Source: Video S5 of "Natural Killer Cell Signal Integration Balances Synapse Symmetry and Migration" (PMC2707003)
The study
The authors place human NK cells on target cells, or on glass coated with antibodies or ligands for an integrin (LFA-1), an activating receptor (NKG2D) or an inhibitory receptor (NKG2A), alone or combined. They examine how these signals affect cell shape, actin and movement.

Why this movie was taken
It is the LFA-1-only condition in a set of movies comparing coatings. A live cell of the human NK line NKL, carrying YFP-actin, is on a slide coated with antibody against LFA-1; no other receptor antibody is on the glass. Imaging is by TIRF (100x objective), which lights only a thin layer next to the glass, so the signal is actin at or near the surface touching the slide. Single panel, one channel, shown in grey; brighter means more YFP-actin close to the glass. The printed clock runs from 0 to 411 s over 412 frames, about 1 s per frame. Scale bar 5 µm.

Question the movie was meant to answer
When LFA-1 alone is engaged, how do the cell's contact with the glass, its outline and its actin distribution behave over time?

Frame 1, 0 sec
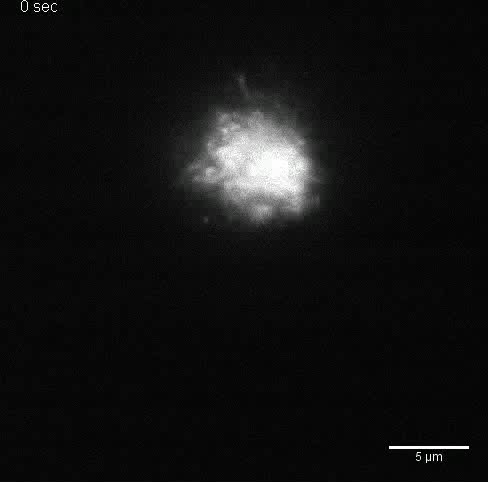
The NK cell is holding the glass through LFA-1, the integrin lymphocytes use to grip ICAM on other cells; here an antibody stands in for that ligand. Engaged LFA-1 links through adaptors such as talin to the actin cortex, and in T and NK cells it can trigger actin assembly. Branched, Arp2/3-built networks push membrane outward, while myosin contraction and retrograde flow pull it back, and the balance decides whether a cell spreads evenly, stalls or polarizes and crawls. With NKG2D and NKG2A left unengaged, the movie asks what the adhesion signal does alone.

At the start the cell has a compact contact, roughly 7–8 µm across, so it has probably landed recently or spread little, though its landing was not filmed. YFP-actin is densest over the middle and one flank of the contact, with no actin ring at the edge and no broad thin lamellipodium. The margin is ragged, with small actin clumps on the opposite flank, one thin filopodium-like spike and an isolated spot just outside the main contact, perhaps the tip of a protrusion touching down. The reporter includes unpolymerized actin, so the bright centre may partly reflect thicker or closer-lying cytoplasm rather than filaments. A single frame cannot show whether the lopsidedness marks a direction of travel.

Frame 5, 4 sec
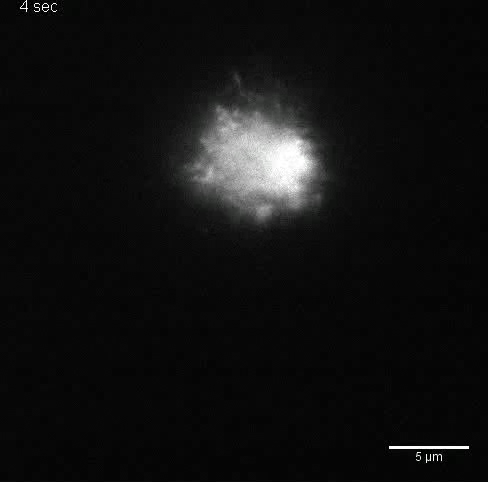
The cell is concentrating its near-glass actin toward one flank while the contact itself stays in place. Over 4 s the densest YFP-actin moves step by step from just off-centre to that flank, a little over 1 µm, and the middle and opposite side dim to a more even level. The margin there advances only a few tenths of a micrometre, and the clumps on the opposite flank hold their positions, so this is internal redistribution rather than crawling.

Local actin assembly downstream of LFA-1 could produce this, with disassembly behind it. However, about 0.3 µm/s is fast for lamellipodial growth, and the signal is smooth, so cytoplasm or cortex pressing closer to the glass on that side is at least as likely; TIRF cannot separate the two. The thin spike persists with a slight tilt, while the isolated spot fades, probably because that tip lifted or its actin disassembled. Whether the lopsidedness becomes a stable front remains open.

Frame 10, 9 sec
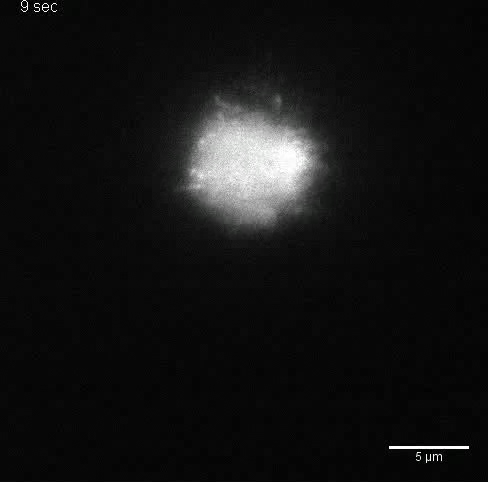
The cell is settling more evenly onto the LFA-1 antibody rather than building on its lopsided start. Over 5 s, near-glass YFP-actin rises across the middle and the flank opposite the bright one, filling the gaps between the edge clumps so that the ragged contact becomes rounder. The bright flank stays put but stands out less, and the margin just beside it dims and draws in slightly, so the earlier shift has not developed into an advancing front.

The rise is gradual, smooth and broad, without a bright edge or ruffles, which favours the cell body flattening and bringing cortex and cytoplasm nearer the glass as more LFA-1 binds; diffuse actin assembly could add to it. The edge is still probing: the long thin spike fades within about 3 s, while a small spot and a short spike near it, and later a fine spike by the opposite-flank clumps, become visible. These are probably short-lived filopodia or membrane folds touching down and lifting.

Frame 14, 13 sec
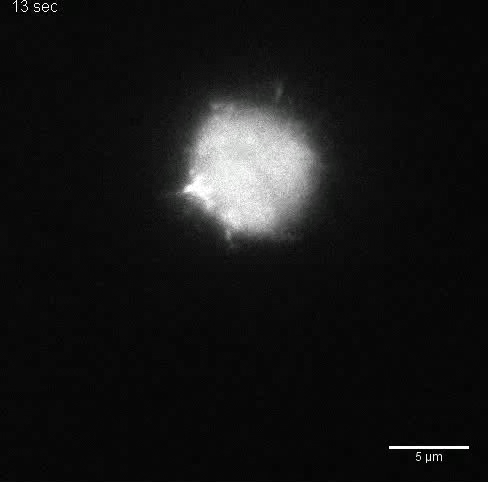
The cell is replacing its broad, lopsided actin signal with a compact actin focus on the opposite flank. The formerly bright flank fades into the surrounding level within about 2 s, while the contact fills out into a nearly round footprint and one side advances roughly 0.5 µm. This fits continued settling of the cell body on LFA-1 antibody and shows that the first asymmetry was not a stable front.

From 11 s the old edge clumps brighten and merge into a wedge over 1 µm across, tapering outward into the fine spike. Its sharp outline and local brightness favour filament assembly or bundling at the spike's base, though a membrane fold pressed to the glass is possible. The neighbouring margin sharpens and bows slightly inward between the wedge and a new spike, suggesting a cortex under tension between anchored points, probably through myosin. The fine spike has lasted at least 4 s, so my "short-lived" label does not fit it. Whether the wedge becomes a front or a trailing anchor is unclear.

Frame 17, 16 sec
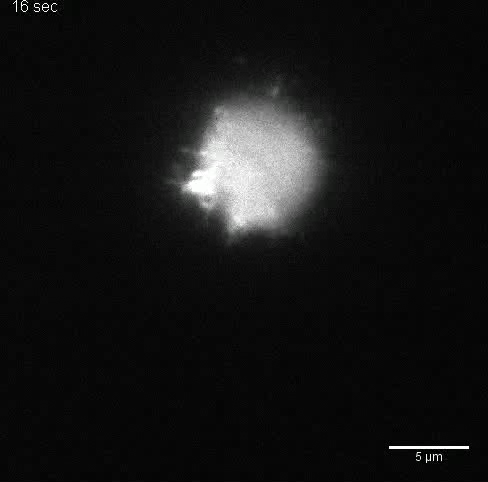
The cell is building its actin focus into a stronger, many-pronged structure while the membrane on either side pulls back. The wedge brightens and widens to roughly 2 µm over 3 s, but its tip hardly advances: it thickens inward and sideways, with extra prongs and a small loop beside it. Local filament assembly and bundling, probably driven by clustered LFA-1, fits this sharp, confined growth better than settling of the cell body.

The neighbouring margins draw in by about half a micrometre or more, deepening the notch between the wedge and the nearby spike, whose base now tapers into a corner. This strengthens the case for tension between adhesive points, although edges lifting out of the TIRF layer would look similar. A fine spike appears from 14 s on the wedge's other side and may be a filopodium or a fibre left by retraction.

The rest of the contact dims slightly and its far edge stays put, so the cell has become asymmetric without yet moving. The fixed tip suggests an anchor, but an emerging front remains possible.

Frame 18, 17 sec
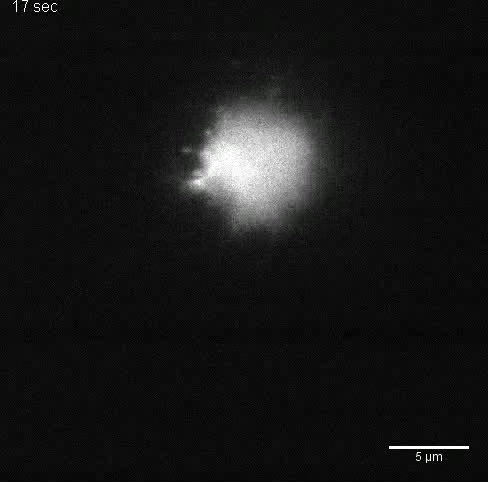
The cell abruptly loses most of its actin wedge from the lit layer, and the whole contact changes with it. Within 1 s the wedge shrinks to a small spot near its old tip, the footprint loses roughly a sixth of its area, and a smooth patch roughly 2 µm inward becomes the brightest part, joined to the spot by a narrow neck. Because each frame is contrast-stretched to its own brightest part, and background and noise jump at this step, the patch probably stands out by keeping more of its signal than its surroundings rather than by gaining actin.

Actin flow in lymphocytes is usually well below 1 µm/s, so the wedge's filaments did not slide there. The wedge may have lifted or come apart. However, no other single-second step in the movie is as large: the corner spike and margins blur together and haze fills the notch, so a shift in focus or TIRF depth is at least as likely to explain most of the change as a sudden loss of adhesion.

The surviving spot fits a remaining adhesive point, but my reading of the wedge as a steadily strengthening structure now looks too firm. The contact as a whole has not moved.

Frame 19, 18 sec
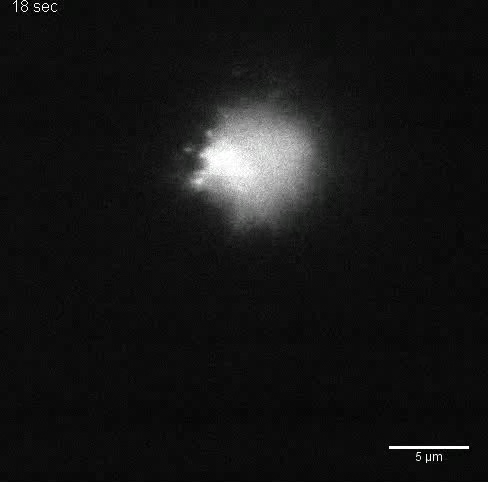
The cell keeps a smooth near-glass patch against the notched flank, and the old wedge does not re-form. Over 1 s the patch gains a clearer boundary and the cell body beyond it dims slightly. The small points along the notch also sharpen, so a brief focus change may explain some of the earlier blur. The wedge stays reduced to its tip spot even as detail returns, which supports some real loss of that structure from the glass.

The patch is still smooth and mostly set back from the edge, without fibres or prongs of its own. It is therefore more likely a place where cortex and cytoplasm stay close to the LFA-1 antibody than a newly built filament network, for which 1 s is also short. The tip spot and a fainter spot about 1 µm outside the margin hold their places, consistent with small adhesive remnants. The outer margin barely moves, so the cell is not crawling.

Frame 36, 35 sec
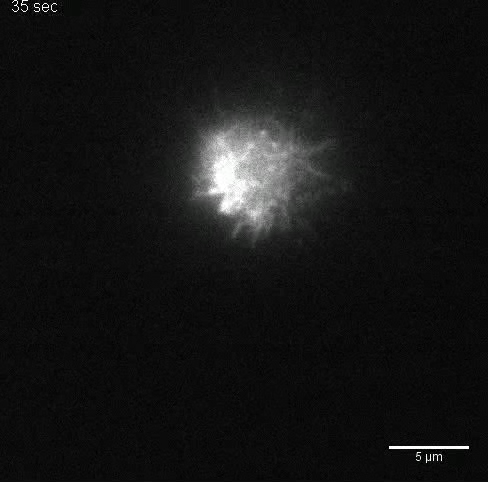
The cell shows a fibrous, spiky actin network at the glass instead of the smooth patch. Until 26 s the smooth signal persists, with small prongs and loops changing along the notched flank and a brighter patch opposite. Between 26 and 27 s the haze gives way to textured actin, with forked spikes on one side and another at the lower margin. The whole contact sharpens in one second, too suddenly for filaments to grow everywhere, so a change in focus or TIRF depth probably revealed spikes that already existed.

The later changes are safer to read. From 30 to 33 s an actin clump flares at the lower margin; as it fades, actin builds by 34–35 s into a dense band about 3 µm long along the neighbouring, formerly notched flank. The order suggests local filament assembly under LFA-1 passing from one stretch of margin to the next. The opposite flank's forked spikes hold position for about 8 s, fitting anchored filopodia or retraction fibres.

My "nearly round footprint" probably included cell body hovering near the glass. The cell is polarized in its actin, but shows no broad lamellipodium or clear travel.

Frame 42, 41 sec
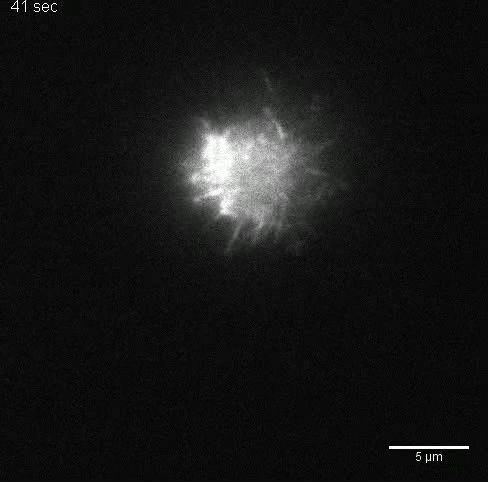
The cell is extending its actin-rich side along the glass while anchoring itself with more slender spikes around the edge. Over 6 s the dense YFP-actin band lengthens by roughly 1 µm along the formerly notched flank, and by 41 s short, bright prongs fringe its outer side. This gradual, directional build-up, with the spikes staying sharp, favours local filament assembly under LFA-1 over cell-body settling, although closer contact could add to it.

A spike on the margin beside the band lengthens by about 1 µm, a speed plausible for filopodial growth. On another margin a thin spike brightens from about 38 s, with a faint segment in line about 2 µm farther out; it may be one long filopodium touching the glass in places. The opposite flank's forked spikes hold their places, supporting anchorage. Meanwhile the interior loses its fibrous texture and becomes more even, perhaps as filaments there disassemble. The actin polarity is strengthening, but the contact has not clearly travelled.

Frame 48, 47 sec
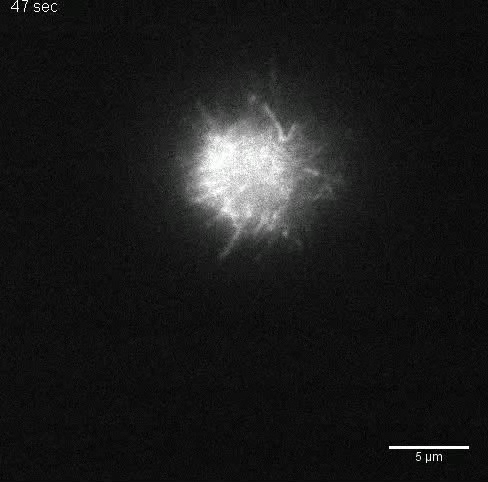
The NK cell is losing its one-sided actin pattern, still without crawling. From about 42 s the dense band fades until it hardly stands out from the interior, and its outer prongs blur into a smoother margin by 47 s. The interior looks brighter, but each frame is stretched to its own brightest part and background and noise climb as well, so the likelier event is that the band's actin disassembles or leaves the glass while the interior changes little. That would be the falling phase of the burst that built the band from about 34 s. My statement that the polarity was strengthening did not hold up.

The edge stays active locally. The spike opposite the lower prongs brightens, and by 45 s a second arm about 1 µm long rises from its fixed inner end, forming a V. This suggests two filopodia or membrane folds sharing an adhesive root. The faint outer segment fades out of line with the spike, weakening my single-filopodium reading. Elsewhere, the longest lower spike keeps its place and extends slightly, consistent with an anchored protrusion.

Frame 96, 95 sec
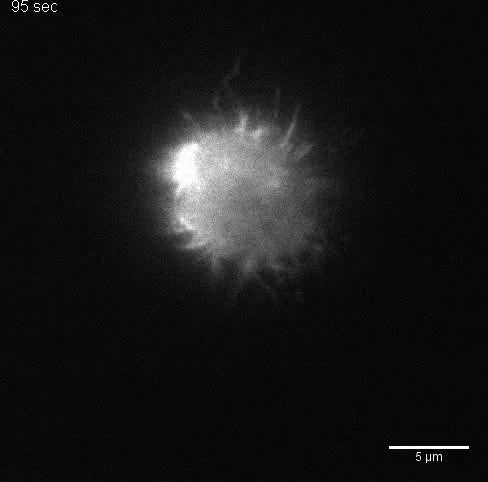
The NK cell is spreading on LFA-1 antibody while bursts of actin pass repeatedly round one side of its contact. A bright focus lights up at the lower margin at about 51 s, again at 66–71 s and again from about 86 s; each fades as actin brightens along the flank and builds a cap farther round, best seen at 77 s and 93–95 s. The cap is thus the end of a repeating relay, about 18 s apart, rather than a fixed pole. Assembly triggered in neighbouring stretches one after another, with disassembly behind, could produce it; a travelling zone of closer membrane contact could contribute.

The footprint has grown from about 8 to 10 µm across, mostly on the side the bursts visit, while the opposite margins barely shift. This looks like uneven spreading, probably driven by the bursts, rather than crawling. Finger-like actin bundles brighten and fade along the same flank.

Spikes also turn over: the V is gone, a lower pair lasts over 20 s before fading, and new spikes persist from about 84 s. A thin, wavy thread seen by 91–95 s is probably a slack filopodium or retraction fibre.

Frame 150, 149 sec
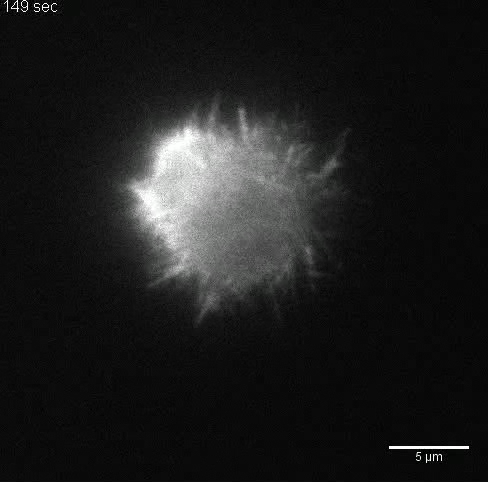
The NK cell keeps spreading on LFA-1 antibody while actin bursts sweep round its contact at a steady rhythm. Foci light up along the lower margin at about 104, 122 and 140 s, roughly 18 s apart, and each is followed about 10 s later by brightening at the far end of the actin-rich flank, as a cap or crescent at 112–117, 131–135 and 148–149 s. The direction is the same every time.

The last pass shows the handover best: small clumps appear along the lower margin from 136 s and progressively farther inward until about 142 s, then vanish, while a bright band fills the concave edge and shifts along the flank to the old cap site. The bright zone travels at over 1 µm/s, far too fast for filament transport, so successive local assembly and disassembly is likely; mast cells show cortical actin waves with cycles of seconds to minutes [PMC11378572]. Closer membrane contact may contribute.

The flank and lower margin have each advanced about 2 µm since 95 s while the opposite margins hold, so the cell widens unevenly more than it crawls. The wavy thread is gone, but a forked spike opposite the flank persists from about 131 s, consistent with anchorage.

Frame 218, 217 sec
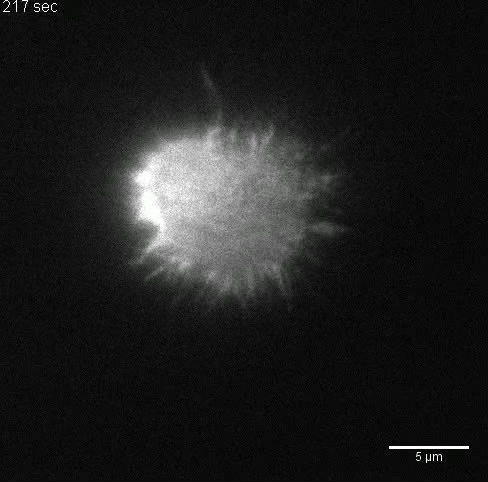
The NK cell has stopped widening and now circulates actin around a stable contact roughly 12 µm across. Lower-margin foci recur at about 156, 172, 190 and 207 s, some 17 s apart, so the rhythm continues although the spreading has levelled off. In the last pass clumps light up along the lower margin from about 204 s, merge into a rim band and travel round the lower-left flank to the left margin by 217 s, at about 1 µm/s.

The route and direction match earlier passes, and the far right margin stays outside them. Actin assembly relayed from one region to the next, with disassembly behind it, probably drives this; the regular timing would fit an excitable network that must recover before firing again. Closer membrane contact could contribute. Behind the band the margin draws back into a notch and leaves radial spikes, probably retraction fibres, suggesting local protrusion followed by contraction.

Two rounded dim areas are clear in the contact at about 170–190 s and fade as later bands pass; they may be vesicles, organelles or membrane lifted from the glass. A thin filament about 4 µm long persists on the upper margin, while the old forked spike is gone.

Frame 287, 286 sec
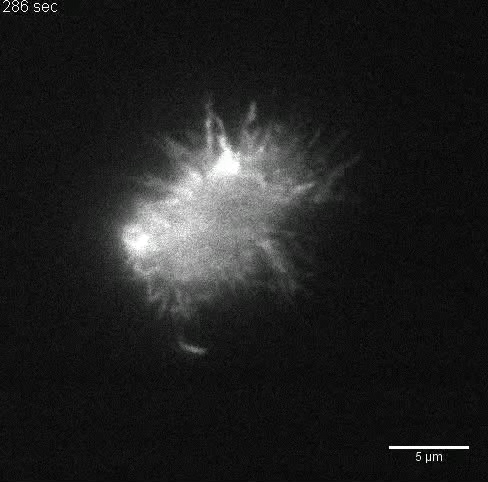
The NK cell replaces its round contact with an angular one by gaining a new foothold on one side and drawing in on another. Another actin band runs from the lower margin to the lower-left at 223–231 s, but later none is clear. At 248 s an actin-rich strip touches the glass 1–2 µm beyond the lower-left margin, widens into a bright wedge about 3 µm long by 255–258 s, and joins the main contact by about 264 s, forming a left tip. It was probably a lamellipodium or membrane fold arching over the glass before its edge landed on LFA-1 antibody.

Meanwhile the upper-left margin retreats about 2 µm, leaving radial spikes that fit contraction against anchored retraction fibres. From 268 s one focus at a spike base fades there, while clumps at the bases of the upper spikes merge by 282 s into a compact focus that stays put, probably filaments bundling under tension. A second focus appears at the left tip by 284 s.

A dim, round area shifts toward that tip before disappearing, perhaps a vesicle or lifted membrane. New prongs extend below from 282 s, and at 285–286 s a curved segment lands about 1.5 µm beyond the margin, much as the strip did.

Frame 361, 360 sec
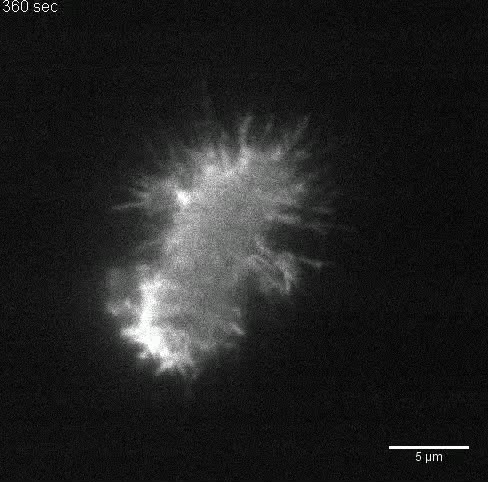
The NK cell has stretched into an elongated, two-ended shape by building a new lobe from its lower side. The curved segment that landed below fades by about 294 s without holding. A second patch touches down near the same place at 312–316 s; this time smooth signal fills the gap by 318–324 s and the lobe takes shape. Failed and successful landings at one site suggest that protrusions reach ahead and keep only those LFA-1 contacts that hold.

The main contact is now roughly 15–17 µm long including spikes, and its lower edge lies about 4 µm farther out. The upper spiky end largely holds, so this is polarized extension more than crawling, though the lobe could become a front. Looped fibres in the opposite notch hold place, suggesting a waist tensioned between anchors.

Actin comes to this side in bursts, at about 300, 328, 344 and 360 s. In the last, a smooth rim becomes a dense, jagged, pronged band as the edge advances about 1 µm, so renewed local assembly probably drives it. A round dim area stays inside the lobe from about 309 to 358 s and moves with it, which favours a vesicle or organelle over fixed lifted membrane. Another focus condenses at the base of fanned spikes on the upper-left margin, probably from bundling under tension.

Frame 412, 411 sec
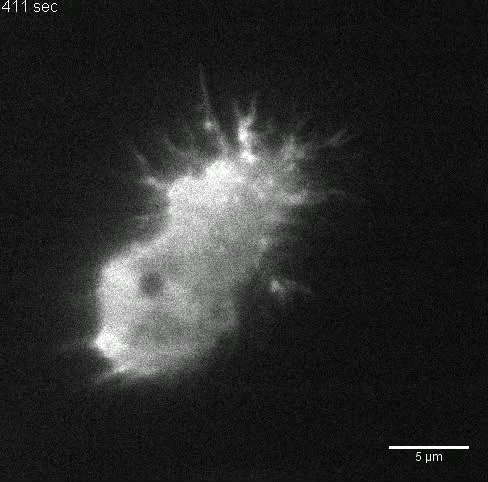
The NK cell keeps its elongated, two-ended contact and goes on feeding actin to the lower lobe in bursts, without turning it into a steadily advancing front. After the 360 s burst, others peak at about 377 and 395 s, some 17–18 s apart. Between them the lobe rounds out with a smooth rim, as at 387–391 s. A compact focus also flares in the opposite notch at 370–376 s and fades, leaving only a small remnant of its fibres.

In the last burst the rim thickens, then breaks into clumps and sharp prongs by 400 s, fitting local assembly and bundling. A curved actin strip 4–5 µm long appears beyond the lower edge at 398 s, moves outward about 1.5 µm and is gone by 403–404 s. It was probably the edge of a thin protrusion or membrane fold that skimmed the glass without securing adhesion.

The prongs then shorten and the contact looks more even, mainly because the bright rim fades. The round dim area reappears between bursts and shifts inward about 2 µm from 393 s as the lobe changes shape, favouring a vesicle or organelle. Actin foci still turn over among the upper spikes.

So in this cell, LFA-1 engagement accompanies spreading, recurrent actin assembly and elongation, without a stable symmetric contact or sustained crawling.

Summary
The NK cell grips antibody-coated glass through LFA-1, which couples to cortical actin. Local actin assembly probably pushes its margin out, while contraction and anchored spikes shape what remains.

For the first 26 s the cell holds a compact 7–8 µm contact with shifting, mostly smooth actin signal. Abrupt whole-contact changes at 17 and 27 s are probably partly focus or TIRF depth; after 27 s spikes and textured actin are clear. From about 32 to 231 s bursts of near-glass actin start at the lower margin about every 17–18 s and pass round the left flank in one direction. Meanwhile the cell spreads unevenly to about 12 µm by 149 s and then stops widening. From 248 s it changes shape: an actin strip lands beyond the lower-left margin and is joined by the contact, the upper-left margin draws in, and a later landing at 312–316 s seeds a lower lobe fed by further bursts. By 360–411 s the cell is elongated, about 15–19 µm including spikes, with a spiky upper end.

My "no clear crawling" needs qualifying: the contact's centre ends nearly 7 µm from its start, although the upper end stays attached.

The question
On LFA-1 antibody alone, this cell makes a lasting but irregular contact that spreads, retracts locally and elongates (0, 149, 286 and 411 s). Its outline is spiky and changing, with no lasting symmetric shape. Its actin is uneven and mobile, forming recurrent travelling bands, caps and foci rather than a stable ring. The contact shifts by one-sided extension, without sustained whole-cell crawling.

The movie answers this clearly for one cell, but only partly for LFA-1 in general. It contains no other coating. In single-cell companion movies, an NKG2D-only cell spreads into a broad contact with an actin ring round a dim centre, an NKG2A-only cell keeps an even, punctate contact that changes little, and an LFA-1 plus NKG2A cell starts elongated with a broad thin protrusion, then becomes more compact. TIRF also mixes actin amount with membrane distance, and each frame here is contrast-stretched, so only relative brightness within a frame is reliable.

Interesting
1. Actin bands recur with a regular beat: twelve lower-margin bursts from about 32 to 224 s, each reaching the far end of the flank roughly 10 s later at over 1 µm/s. The far right margin does not share it, so it is not a flicker of the whole image. Bursts in the lobe at 360, 377 and 395 s have a similar spacing. I am confident of the rhythm and direction, less of the mechanism. Mast cells show actin waves with cycles of seconds to minutes [PMC11378572]; in U2OS cells ventral waves depend on integrin engagement and release, but move only about 1.6 µm/min [PMC3206032]. Test with a membrane marker alongside YFP-actin, plus Arp2/3 inhibition.

2. Extension begins ahead of the contact. Actin strips land beyond the edge at 248, 285, 312 and 398 s; the first and third are joined by the cell, the others vanish. Thin protrusions may be arching over the glass, with only some landings securing adhesion. The landings are clear, the arching is a guess. Test with a membrane dye and interference reflection imaging, and with different antibody densities.

3. A round area poor in near-glass actin, about 1–1.5 µm wide, can be followed from about 309 to 411 s, disappearing briefly during bursts; similar areas appear at 170–190 and 260–283 s. It moves with the lobe, so a vesicle or organelle is likelier than fixed lifted membrane, though its identity is unknown and it seems large for a single lytic granule. Test with LysoTracker and a membrane dye.

4. Actin condenses at spike bases (268–286 s, again at 411 s), and a remnant stays beyond the retracted lower-right margin. These may be loaded LFA-1 adhesions that hold one end while the other extends. Confidence is moderate. Test by imaging talin and myosin, inhibiting myosin, and replacing the antibody with ICAM-1, which might release more easily.

